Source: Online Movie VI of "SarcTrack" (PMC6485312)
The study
The authors wrote software that follows fluorescently tagged sarcomeres in videos of beating cardiomyocytes made from human induced pluripotent stem cells, and tested it with drugs and a gene variant.

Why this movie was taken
To compare wild-type cells with isogenic cells carrying a heterozygous truncating variant in MYBPC3 (myosin-binding protein C), a genotype found in many patients with hypertrophic cardiomyopathy. Green is GFP fused to titin, which marks the Z-discs of sarcomeres. Live cells at day 30 of differentiation, fluorescence microscope, 100x objective. The clips appear to run one after another: the first frame is labelled WT, the last MyBPC(t/+); they show different fields of view. The methods give 5-second recordings at 30 frames per second or more, but playback speed is not stated. No clock or scale bar is visible in the two frames seen. Whether the cells were electrically paced is not stated for this movie.

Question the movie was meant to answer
Does the beating of the sarcomeres differ between wild-type and MyBPC(t/+) cells, and if so, how?

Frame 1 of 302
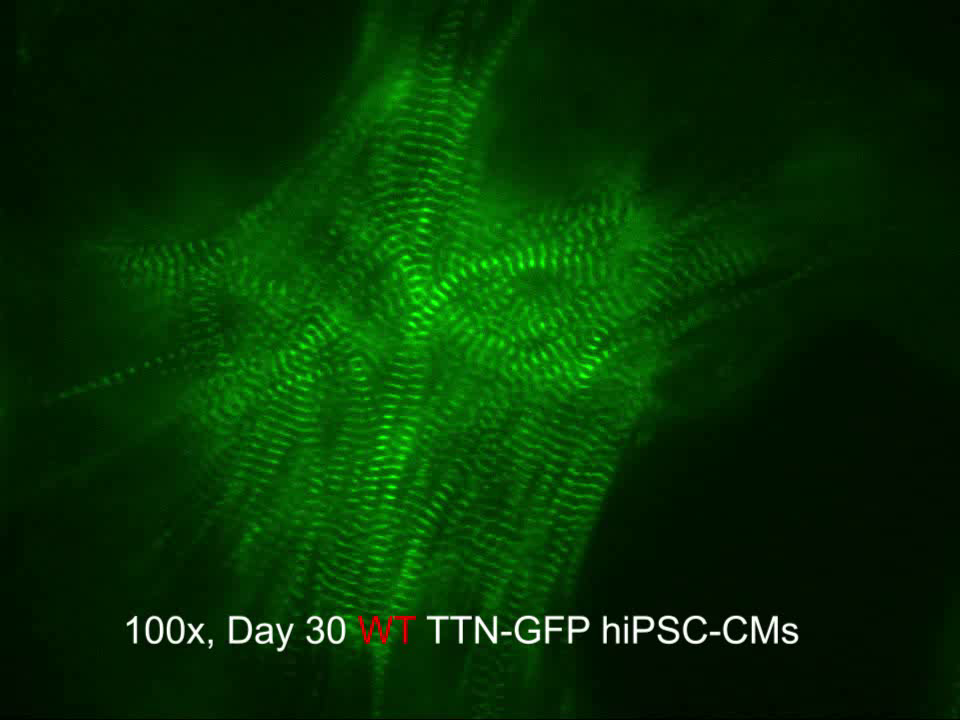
This wild-type cardiomyocyte has built its contractile machinery as myofibrils, chains of sarcomeres joined end to end, and titin-GFP marks the Z-disc at each joint, so the distance between neighbouring stripes reads out sarcomere length. In a normal beat, an action potential raises cytosolic calcium, calcium binding to troponin frees actin, and myosin heads pull the thin filaments inward, drawing Z-discs together. As calcium is pumped away the heads detach, and titin's recoil with tension from attachments and neighbours helps restore length. Myosin-binding protein C sits on the thick filament and, from other work, restrains how many heads engage. Truncating variants usually lower its amount, so the mutant cells might shorten more or relax more slowly; the comparison tests this.

The sarcomeres here are well assembled but not aligned along one axis: Z-discs are in register across broad bundles, yet the bundles radiate into several arms and curve around a dim oval, probably a nucleus. Thin, single-file fibrils run to the edges. This layout is typical of immature stem-cell-derived cardiomyocytes lacking the rod shape of adult cells, so shortening should pull in several directions at once. One frame cannot show whether the sarcomeres are resting or contracting; that needs spacing changes over time.

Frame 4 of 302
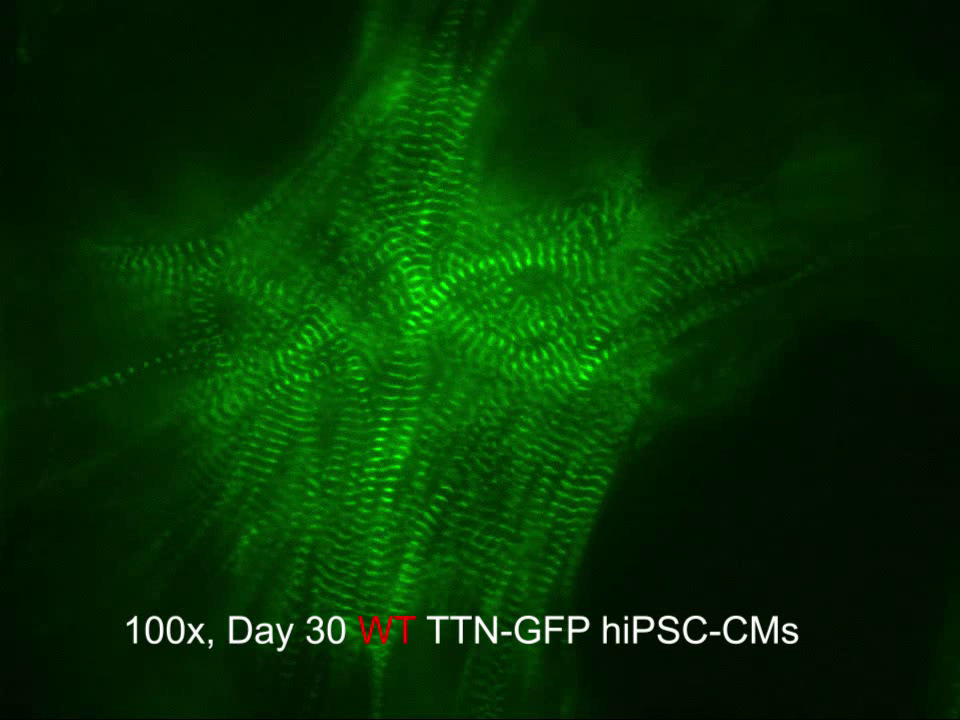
The wild-type sarcomeres are probably lengthening at the end of a beat. Over these three frame steps Z-disc spacing, averaged over many bundles, grows by about 2%, and the Z-discs of the bundles by the free edge move outward by roughly a quarter of a sarcomere. The left arm slides slightly outward too, while the junction beside the presumed nucleus and the anchored tips stay almost in place. The change is too small to see as a beat by eye, but many chains lengthen together, which passive drift would not do.

The simplest reading is relaxation: calcium is falling, troponin-tropomyosin is covering myosin sites again, myosin heads are detaching, and titin and stretched attachments pull the Z-discs apart. Calcium itself is not imaged. Because lengthening is still under way, the spacing in the first frame was a partly shortened one and should not be taken as the resting length. How far the cell still has to lengthen needs later frames.

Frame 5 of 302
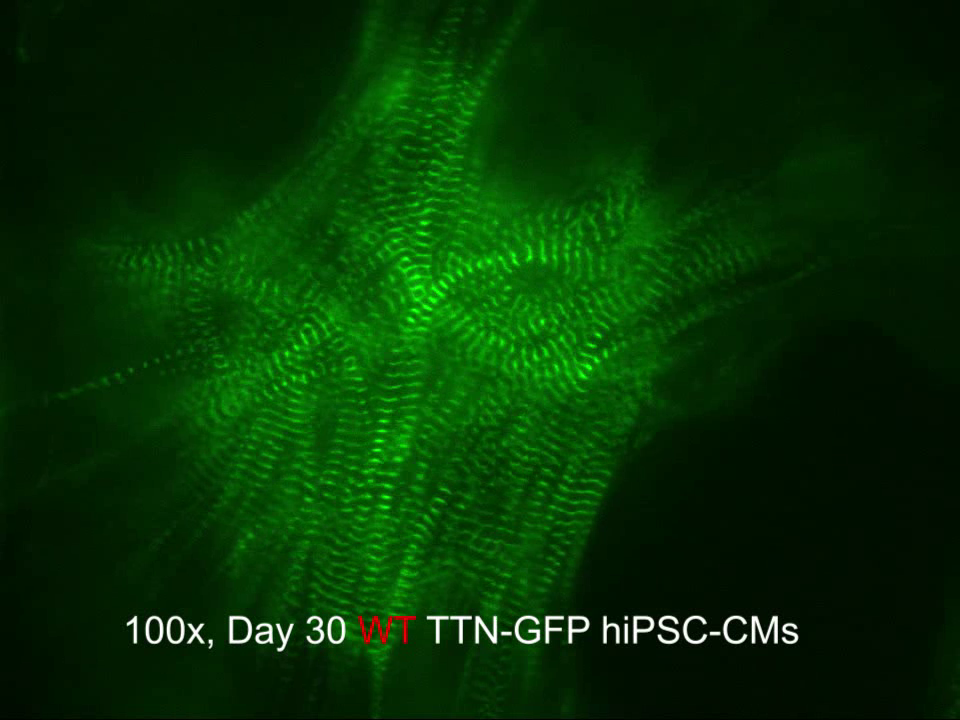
The wild-type cell keeps relaxing rather than starting a contraction. In this one step the Z-discs of the lower bundles, including those by the free edge, move away from the cell centre by about a quarter to half a sarcomere, and the mean Z-disc spacing rises by another 2%. The upper bundle barely moves. Stage drift would carry everything together, so this uneven displacement fits sarcomeres lengthening, with small extensions adding up along each chain toward its outer end.

Myosin heads are probably detaching as calcium falls, and titin's recoil with the pull of the fixed outer ends restores length. The chains whose ends lie farthest from the centre move most, as expected if the central junction and the adhesions are the fixed points. A sudden pull from a neighbouring cell could also draw the bundles outward; smooth settling to a steady spacing would favour relaxation.

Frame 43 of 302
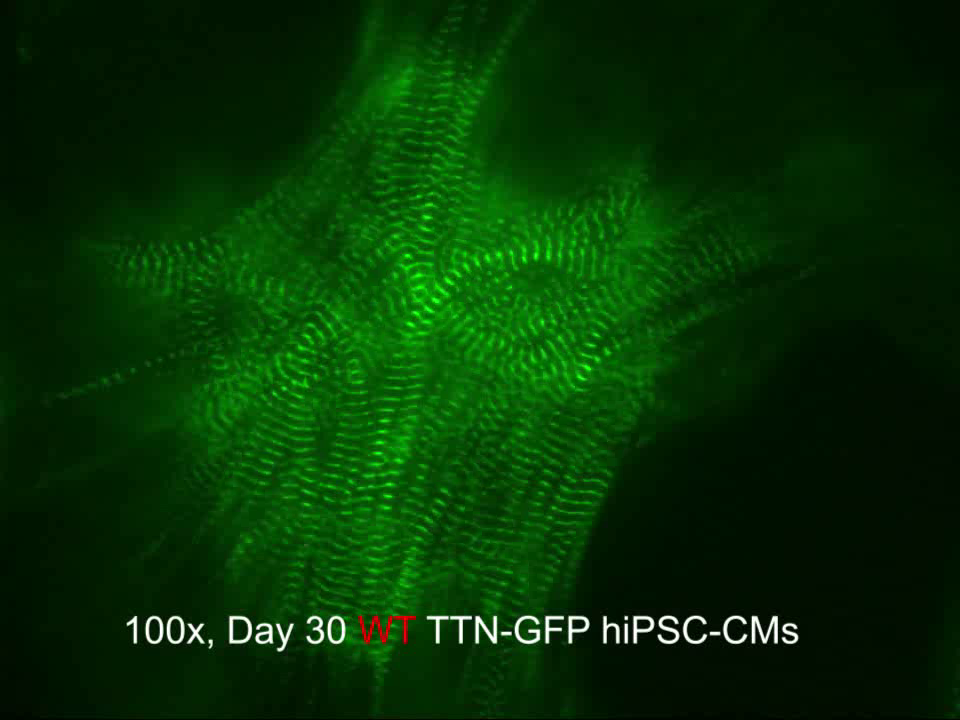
The wild-type cell finishes relaxing, rests, and at the very end starts its next beat. Mean Z-disc spacing is already at its long value by about frame 5, and the lower bundles glide the last half sarcomere outward until about frame 13. From then to frame 42 every bundle holds still, roughly 1 s if the frames play at 30 per second. So long and steady a pattern at the longest spacing fits diastole, with low calcium, troponin-tropomyosin covering actin and few myosin heads attached; this spacing can serve as the resting length.

At frame 43 the rest ends. Mean spacing falls by about 1%, and the junction beside the presumed nucleus is pulled sideways by about a quarter of a sarcomere. The abrupt start after so long a rest fits an action potential releasing calcium and letting myosin heads attach, although only the mechanics are seen. The slight sharpening of stripes at intervals comes from video compression and is not Z-disc remodelling.

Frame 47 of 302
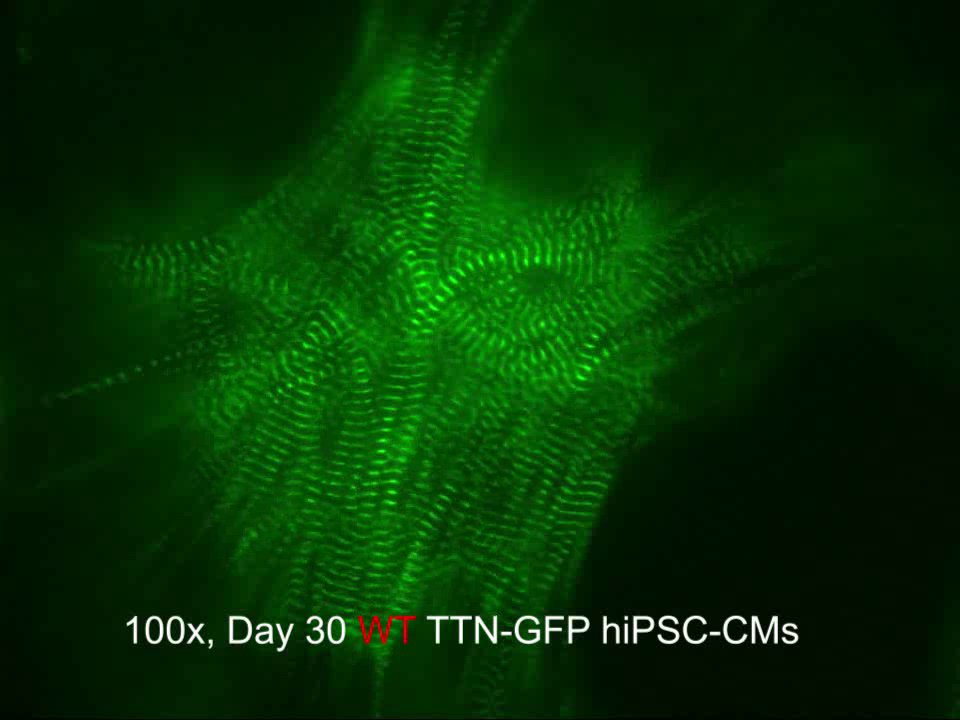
The wild-type cell is contracting. Over these four steps mean Z-disc spacing falls from about 1% to about 4% below rest, and the bundles converge: the central lower bundle slides about half a sarcomere toward the junction, the left arm moves inward by a similar amount, and the junction itself is pulled toward the presumed nucleus by more than half a sarcomere. The stripes keep their order, so this is shortening and not loss of registration.

Most of the fall is complete within about 0.13 s at 30 frames per second, as expected when calcium binds troponin, tropomyosin uncovers actin and myosin heads attach quickly. The bundle by the free edge behaves differently, starting the beat by moving slightly outward, so its sarcomeres are probably stretched first by stronger or earlier-contracting neighbours. The outer anchorages barely move, so the shortening is taken up mostly as movement inside the cell, and the cell's outline hardly shows the beat.

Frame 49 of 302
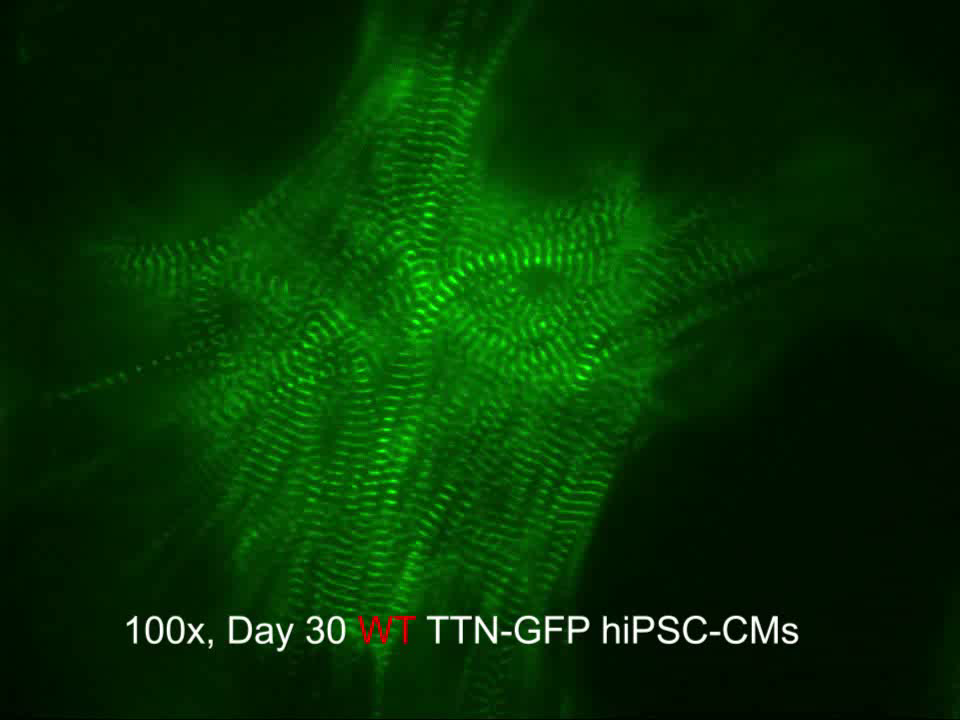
The wild-type sarcomeres go on shortening, more slowly than at the start of the beat. Mean Z-disc spacing drifts down slightly further, to about 4.4% below rest, and the central and lower bundles creep a little more toward the junction, which has almost reached its farthest sideways position. The cell is in the later rise of the contraction, when newly attached myosin heads add little extra shortening against stretched titin, anchored fibril ends and bundles pulling along other axes.

At 30 frames per second these two steps last only about 0.07 s, and the change by eye is slight. It is a continuation of the inward movement of the previous steps, though, and the cell has not returned toward its resting arrangement. Softer stripes in some bundles may come from compression or from myofibrils moving out of focus as the cell thickens; they are not evidence of Z-discs losing their order.

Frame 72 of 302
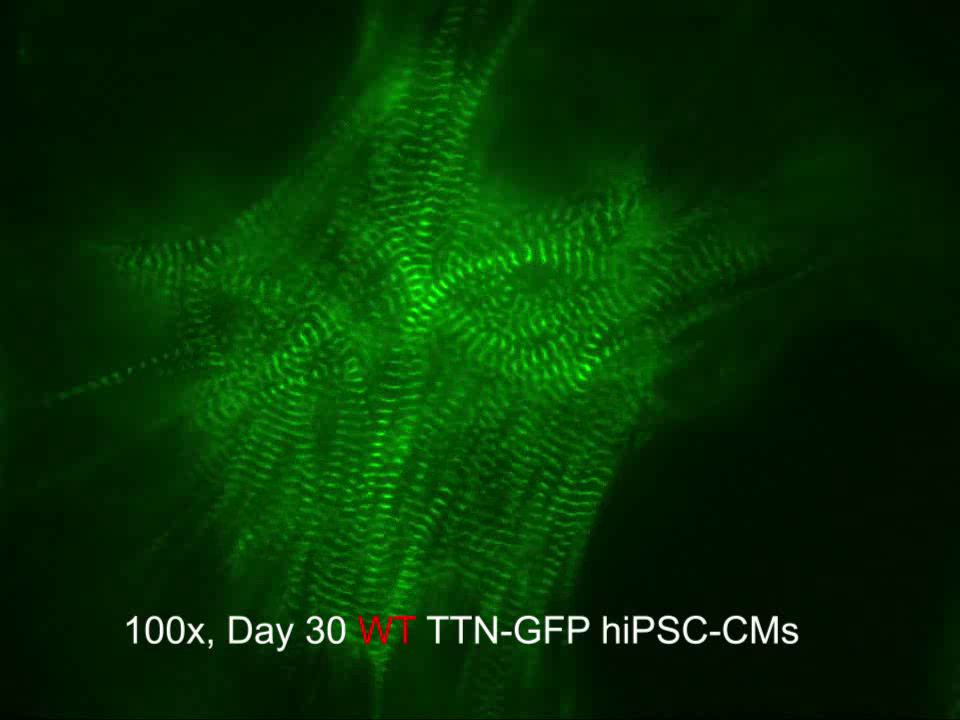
The wild-type cell reaches peak shortening here and then relaxes. Mean Z-disc spacing bottoms out about 5.5% below rest between frames 53 and 63, some bundles shortening by nearly 10% and others hardly at all. The fan of fibrils opposite the free edge is drawn about one sarcomere toward the junction, and the upper bundle is pulled inward from the other side. From about frame 64 the Z-discs separate again, and spacing is back at its resting value by frame 72; the rapid shift between frames 68 and 72 is the fastest part of this lengthening.

The sarcomeres are at least half shortened for about 25 frames, roughly 0.8 s at 30 frames per second, and re-lengthen in about 0.3 s. This fits calcium staying raised, then falling so that myosin heads detach and titin and the stretched attachments recoil. The bundle by the free edge overshoots outward by about a quarter of a sarcomere, probably because sarcomeres still contracting elsewhere stretch it.

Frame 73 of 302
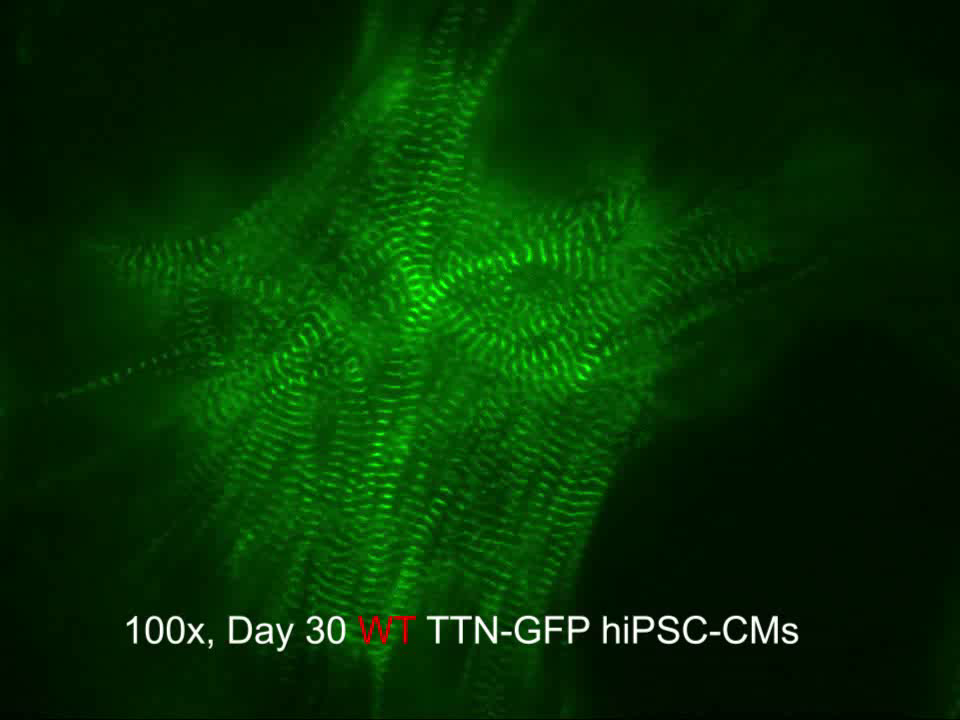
The wild-type cell is near the end of its relaxation. Mean Z-disc spacing is already back at its resting value, but the arrangement is not yet at rest: the fan of fibrils opposite the free edge still lies about half a sarcomere inward of its resting position, the bundle by the free edge lies slightly beyond it, and the upper bundle is still drawn in. Sarcomeres therefore regain their average length before the bundles finish settling against one another, as expected when some lengthen earlier and are stretched by neighbours that are still pulling.

No bundle moves measurably in this single step. That is probably a repeated video frame and not a mechanical pause, so it says nothing about a turning point. Myosin heads are presumably still detaching in the slower bundles as calcium falls.

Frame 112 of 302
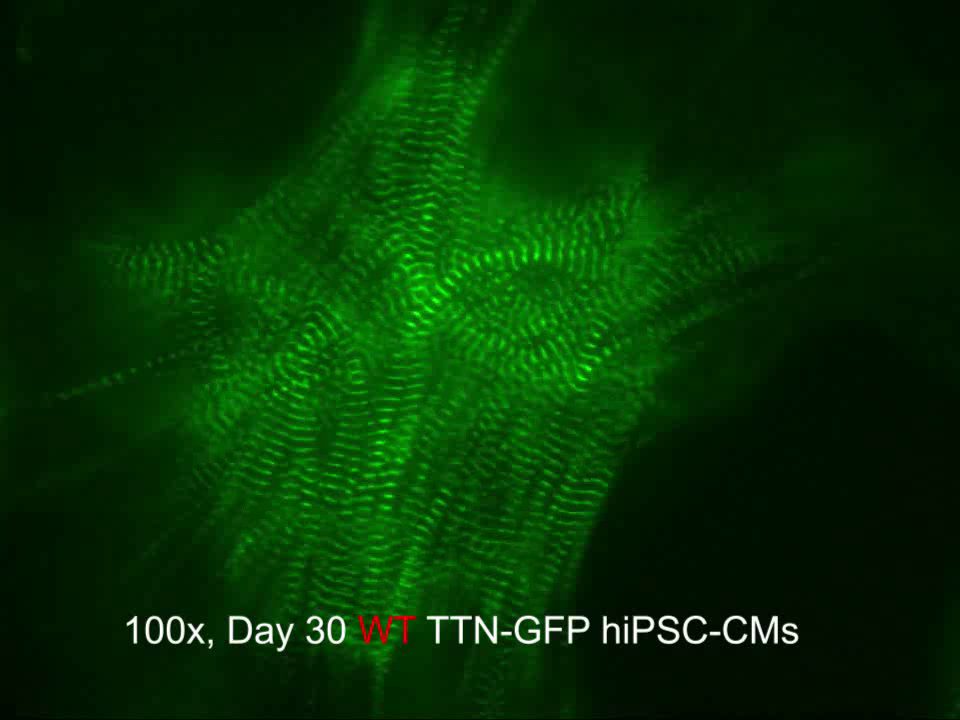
The wild-type cell settles, rests for about a second and then begins another beat. The last bundles glide back to their resting positions by about frame 80, and from there to frame 111 the Z-disc spacing and the position of every bundle stay constant, about 32 frames. Small changes in stripe sharpness at the junction during this rest recur at fixed intervals without displacement and come from video compression, so they are not extra beats. Calcium is presumably low and few myosin heads are attached.

At frame 112 the rest ends as it did before: mean spacing drops by about 1%, and the junction starts to swing toward the presumed nucleus. This onset comes 69 frames after the previous one at frame 43, so the beat interval is about 2.3 s at 30 frames per second, or roughly 26 beats per minute. The long fully relaxed pause shows that tension falls completely between beats and that the next contraction waits for a new trigger.

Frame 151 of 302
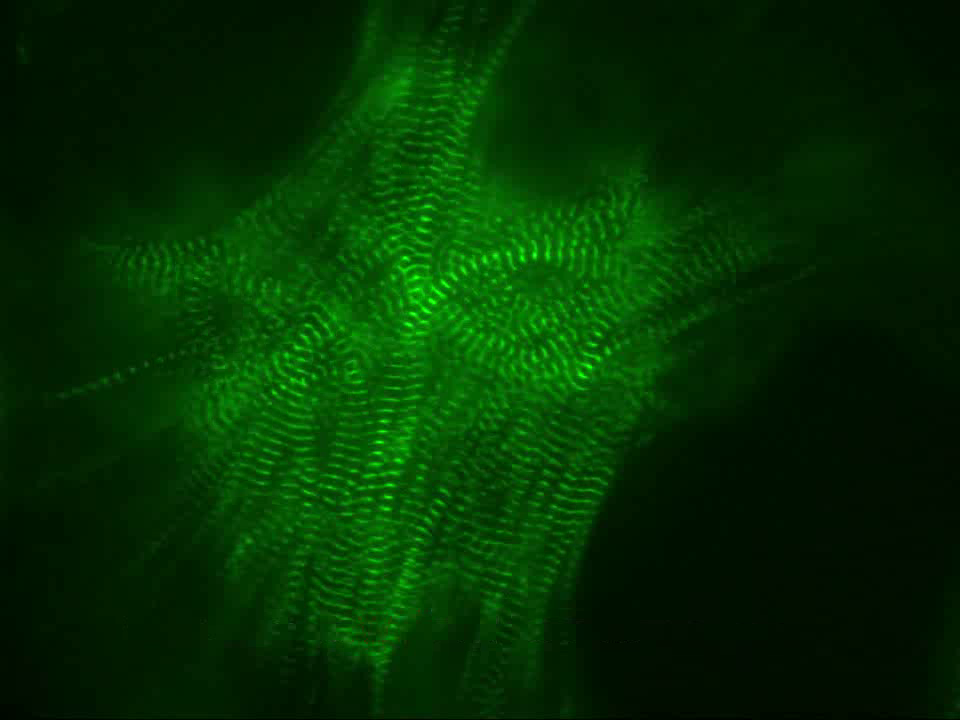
The wild-type cell completes a second full beat that closely repeats the first. Mean Z-disc spacing falls steeply to frame 113, then more slowly to about 5.5% below rest between frames 121 and 130, lengthens from about 134, and is back at rest by 141. It briefly overshoots by just under 1% before the bundles settle by about 146 and hold still. The fan of fibrils again moves about a sarcomere toward the junction while the outer anchorages barely move.

The sarcomeres are at least half shortened for about 24 frames, against 25 in the previous beat, so the time course is reproducible: fast onset, a broad plateau of about 0.8 s at 30 frames per second, and lengthening over about 0.3 s. This fits one calcium rise and fall per beat. The brief overshoot is probably recoil of titin and stretched attachments. The wild-type baseline is therefore a slow rhythm, one beat every 2.3 s, with modest average shortening spread unevenly among bundles that pull along different axes.

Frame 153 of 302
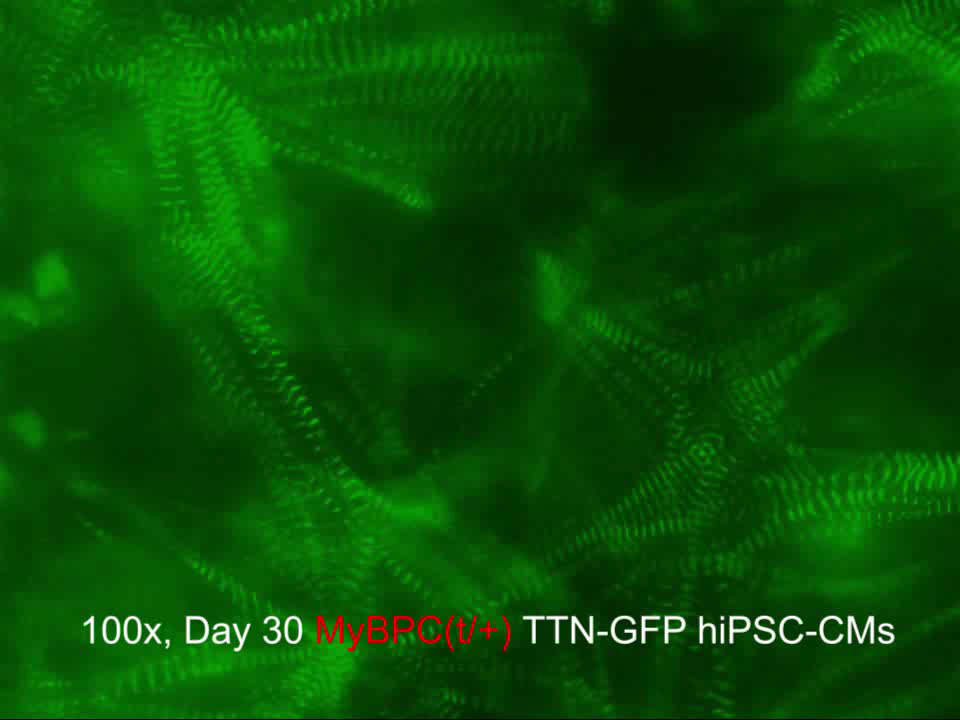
The movie now switches to MyBPC(t/+) cells in a new field, so nothing between these frames is movement. The mutant cells have still built ordered sarcomeres: titin-GFP marks regular Z-discs along a long, curving bundle and in wide parallel myofibrils. In what is probably a separate cell, bundles radiate from a small hub where Z-discs form near-concentric rings. One remaining normal MYBPC3 copy, probably supplying reduced protein, is evidently compatible with sarcomere assembly, as expected for a protein that regulates myosin heads rather than laying down Z-discs.

The myofibrils look sparser and more separated than in the wild-type cell, with dark spaces and blurred, out-of-focus bundles between them. Cell density, spreading and focal depth could explain this as easily as genotype. Sarcomere length also cannot be compared without knowing each cell's beat phase. What tests the variant is how far these Z-discs draw together and how quickly they separate; the long bundle and radiating arms are good places to look.

